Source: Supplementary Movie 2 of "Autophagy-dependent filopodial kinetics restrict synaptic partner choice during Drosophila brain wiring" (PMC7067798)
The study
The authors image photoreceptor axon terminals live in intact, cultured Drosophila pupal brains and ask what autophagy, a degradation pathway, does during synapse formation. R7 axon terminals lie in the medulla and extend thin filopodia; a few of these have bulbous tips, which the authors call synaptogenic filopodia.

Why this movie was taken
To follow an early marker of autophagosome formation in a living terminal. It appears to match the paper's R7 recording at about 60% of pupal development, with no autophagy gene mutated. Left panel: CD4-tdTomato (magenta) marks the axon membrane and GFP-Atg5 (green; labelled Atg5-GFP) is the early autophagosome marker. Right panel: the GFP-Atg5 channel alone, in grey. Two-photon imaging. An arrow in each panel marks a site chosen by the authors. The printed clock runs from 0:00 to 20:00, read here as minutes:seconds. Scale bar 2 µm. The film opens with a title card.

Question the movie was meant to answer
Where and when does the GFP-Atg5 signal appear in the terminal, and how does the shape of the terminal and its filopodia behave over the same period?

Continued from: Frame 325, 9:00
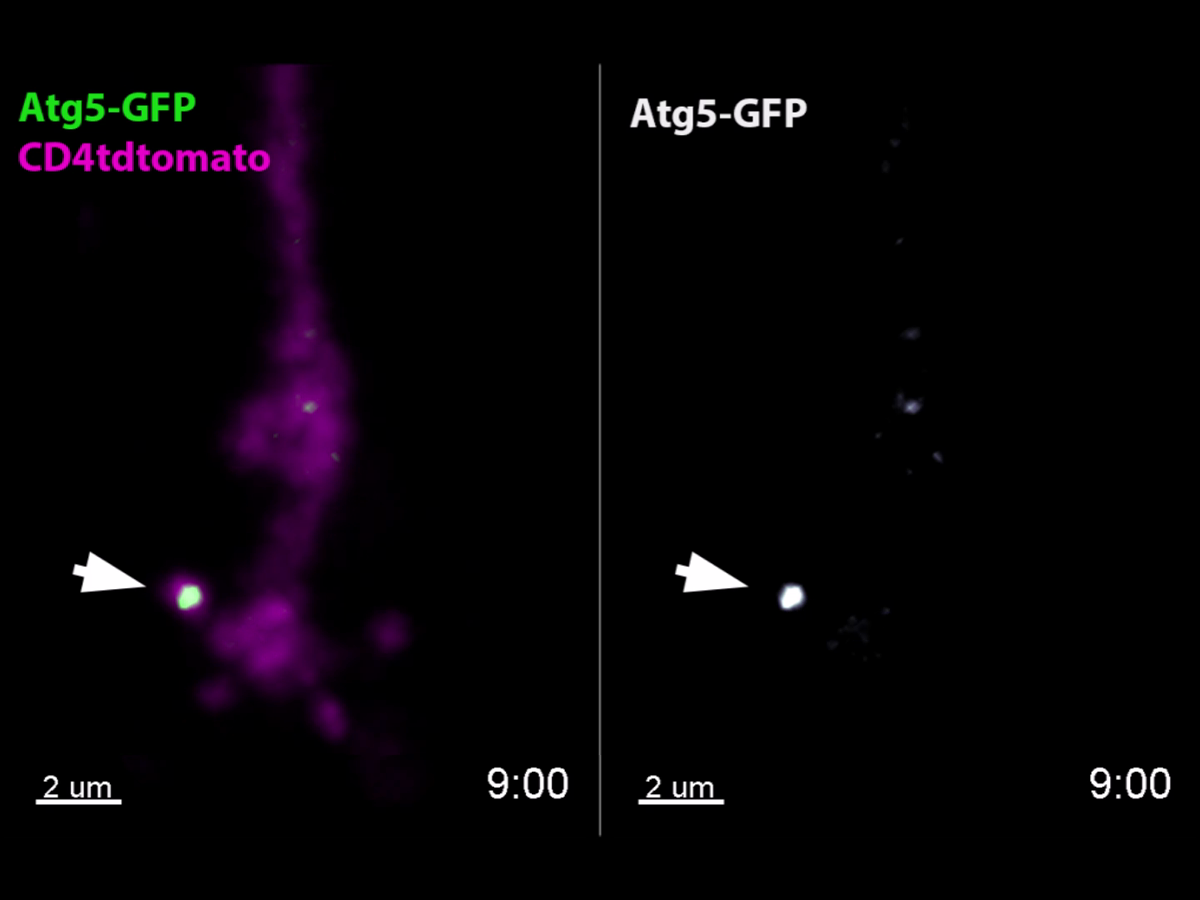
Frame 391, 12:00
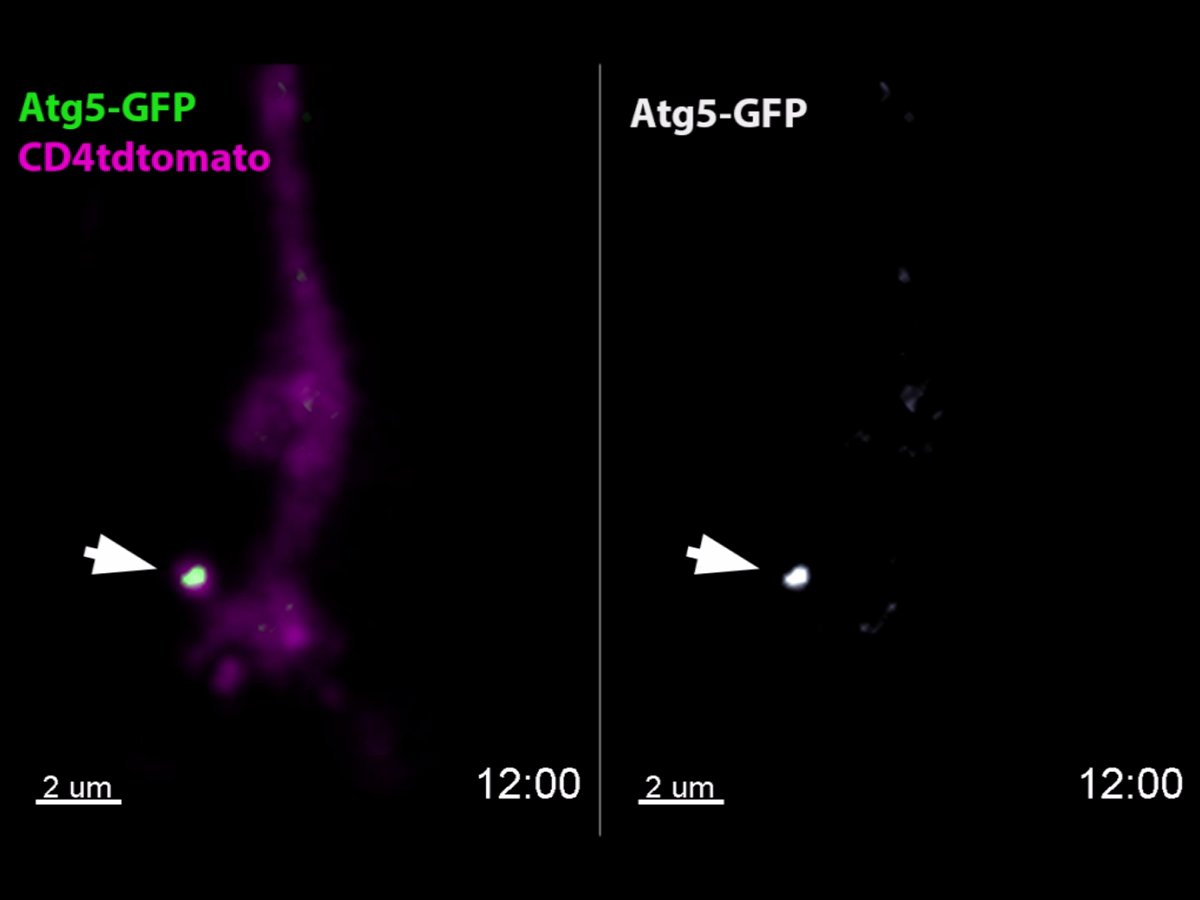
The bulb has stopped gaining Atg5 and now holds most of what it has. Its punctum is nearly as strong at 10:00 as at 9:00, then is smaller, uneven and about 30% weaker at 11:00, before becoming compact again at 12:00 at roughly four-fifths of its 9:00 level. Recruitment and release are probably close to balance, as expected if the isolation membrane is nearly full-grown, though saturation could hide further gain, and focus or slow bleaching could explain the decline. With most of the signal still in place, nothing yet clearly indicates closure, and a stable aggregate remains possible.

The terminal's ending briefly makes a competing spot at 10:00, which breaks into weaker specks by 11:00 and is faint by 12:00. Such assemblies seem to abort or leave focus within minutes, whereas the bulb's persists.

The bulb itself survives, while the knob opposite becomes a pointed process joined to the ending at 10:00 and is gone by 11:00. Below the ending, one knob strengthens as another fades. Loss is therefore not specific to Atg5-bearing filopodia; so far the one carrying Atg5 outlasts its neighbours.

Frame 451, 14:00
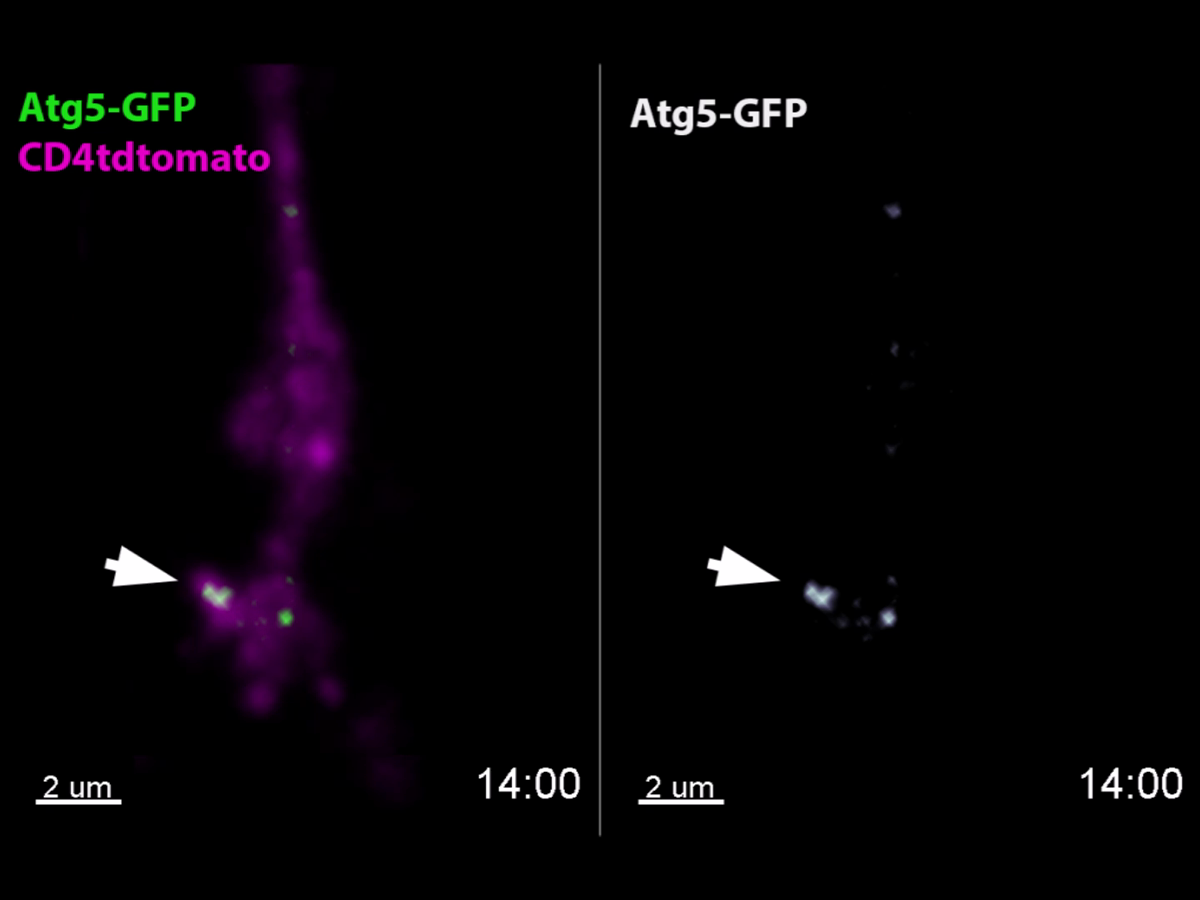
The filopodium that held its bulb for twelve minutes is now retracting. At 13:00 the bulb stretches toward the terminal, with Atg5 brightest on the terminal-facing side; by 14:00 bulb and Atg5 have shifted about 0.7 µm inward, and membrane joins the bulb broadly to the ending. Actin disassembly or lost adhesion could draw it in, and Atg5 accumulated first, an order that fits autophagy destabilising the filopodium but does not prove cause.

The bulb's Atg5 drops sharply at 13:00, then partly recovers as an irregular, lobed patch still weaker than at 12:00. Some Atg5 may be leaving a closing autophagosome, or the structure may be deforming or fragmenting; focus could contribute.

A compact Atg5 punctum brightens within the ending, near a weaker spot seen at 13:00, so local assembly seems likelier than delivery from the bulb, although faint specks between them leave delivery possible. Short knobs persist below the ending, so the terminal is not withdrawing as a whole.

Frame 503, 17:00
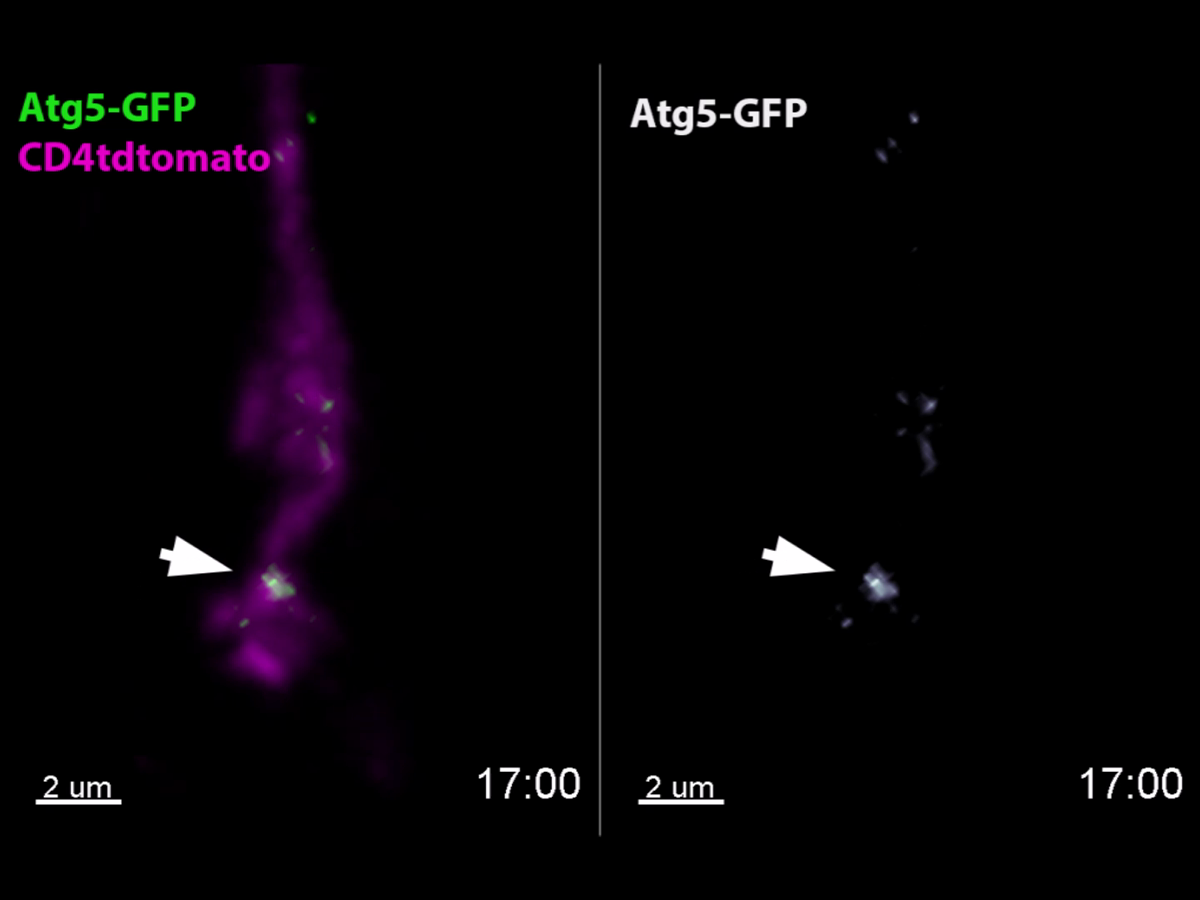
The bulb-tipped filopodium collapses into the R7 terminal and takes its Atg5 structure with it. At 15:00 the bulb is a broad lobe on the ending; by 16:00 no separate bulb remains and the Atg5 lies inside the ending, trailing a streak back toward the bulb's former site. By 17:00 it sits where the ending meets the shaft, about 1.4 µm from its 14:00 position. A patch rich in CD4-tdTomato travels with it, so the bulb's membrane and the Atg5 structure move together. Under 1 µm per minute is slow for dynein-driven autophagosome transport in other neurons, so retracting membrane and actin probably drew it in, perhaps with some motor-driven movement at the end.

Atg5 is compact and back near its 12:00 strength at 15:00, so the earlier drop was probably deformation or focus rather than closure. It then spreads into an irregular patch but loses little in total by 17:00, which fits deformation or fragmentation better than release.

The ending's own punctum has gone by 15:00, leaving a weaker speck about 0.8 µm away that is also lost by 16:00, so assembly there was transient. Below the ending, knobs shorten and merge, so collapse is not exclusive to the Atg5-bearing filopodium.

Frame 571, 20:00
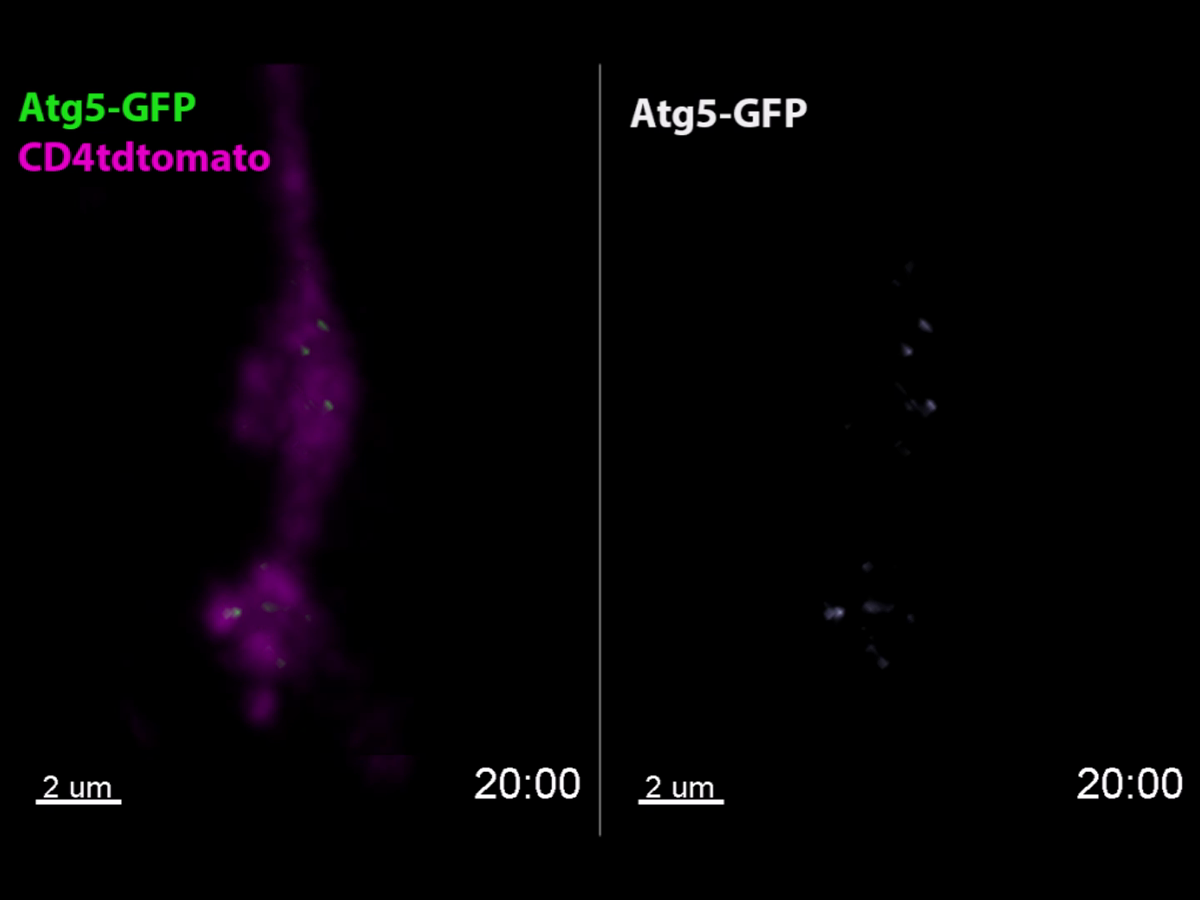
The Atg5 structure is lost abruptly once the bulb has merged with the R7 terminal. Still bright at 17:00 where shaft meets ending, it has almost vanished by 18:00, when only a faint speck remains nearby. The swelling keeps its specks, so this is not general dimming. Buildup took minutes and loss at most one, which fits Atg5 leaving a closing autophagosome. The membrane-rich patch that accompanied it is gone too, and at 18:00 a compact CD4-tdTomato bead without Atg5 sits on the shaft about 1.7 µm away. It could be the same structure moving up the axon after shedding Atg5, but it is gone by 19:00 and may be only a brief varicosity. Movement out of focus or dispersal of an aggregate would also remove the Atg5 signal, and Atg5 cannot report the autophagosome's later fate.

A compact punctum at 19:00 lies about 1.2 µm farther from the shaft and is gone or fragmented by 20:00, so it is probably another transient assembly.

The terminal itself stays active: short processes spread from the ending at 19:00, and by 20:00 a rounded side lobe carrying weak Atg5 and a knob below stand out. No separate bulb has formed again at the old site in these three minutes. The sequence of bulb, Atg5 buildup, collapse and Atg5 loss supports autophagy destabilising this filopodium, but one terminal cannot prove cause.

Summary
The R7 terminal samples possible partners with actin-driven filopodia. In other work, the few that gain a bulb accumulate early synaptic proteins. Atg5 helps attach Atg8 to a growing isolation membrane and largely leaves at closure.

At 0:00 one filopodium already had a bulb without a clear Atg5 punctum. A candidate signal appeared there at 1:00, became a compact punctum by 2:00 and strengthened about tenfold by 9:00. It then stayed strong, with a dip of about 30% at 11:00, until 12:00. Meanwhile the bulb kept its place while processes elsewhere on the ending came and went. At 13:00 the Atg5 shifted about 0.4 µm toward the terminal as the bulb began to stretch, and the bulb had merged with the ending by 16:00. Its Atg5 and a membrane-rich patch moved inward together, with little loss of Atg5, to the junction with the shaft at 17:00; the Atg5 was almost gone by 18:00. Autophagosome assembly in the bulb, followed by collapse and Atg5 release, is the likeliest reading. At 20:00 the terminal was still remodelling, with weak scattered Atg5 and no re-established separate bulb.

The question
The movie answers where and when clearly for this terminal: the sustained Atg5 signal arises in the existing bulb, builds from 1:00–2:00 to 9:00 (4:00, 9:00), persists at 12:00 and is lost between 17:00 and 18:00. The film skips 3:00, 5:00 and 6:00, so the course of the early rise is incomplete. Weaker, mostly transient spots occur in the ending and swelling. Shape is answered well for the bulb, which holds through 12:00 and retracts from 13:00 to 16:00, but less well for thin filopodia, which lie near the display limit while CD4-tdTomato fades by roughly a third. Whether autophagosome formation destabilises the filopodium is answered only partly. The order fits, but other processes also vanish, closure is inferred, and there is no autophagy-deficient comparison here. The authors' companion recording supplies one for shape: two control terminals each keep a bulb for an hour, while atg6 and atg7 mutant terminals keep several. It carries no Atg5 marker, so it cannot tie loss of a single bulb to Atg5.

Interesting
Atg5 built up until about 9:00 and then levelled off before the bulb moved, and at 13:00 it lay on the terminal-facing side of a bulb whose membrane had moved less than 0.2 µm. Late assembly or closure, rather than first recruitment, might trigger collapse, perhaps by removing synaptic or adhesion proteins. Confidence is low, since saturation could hide continued gain and the lead rests on one time point. Imaging Atg5 with Atg8 and a synaptic cargo across many bulbs, with and without Atg6 or Atg7, would test this.

Brief Atg5 spots formed in the ending at 10:00, 14:00 and 19:00 but faded within a minute or two. They may be abortive assemblies, suggesting that the bulb favours sustained recruitment. Confidence is moderate that they are short-lived, low on the cause; faster volumetric imaging with Atg8 would separate abortion from focus loss.

The bulb's Atg5 moved inward with its membrane and disappeared only after merging, when a membrane-rich bead without Atg5 appeared briefly on the shaft about 1.7 µm away. Closure may be completed, or Atg5 released, once the structure reaches the terminal, and the bead might be the departing autophagosome. Confidence is low to moderate for the first and low for the second; Atg8 and a lysosomal marker, plus acute dynein inhibition, could distinguish maturation and transport from passive retraction.

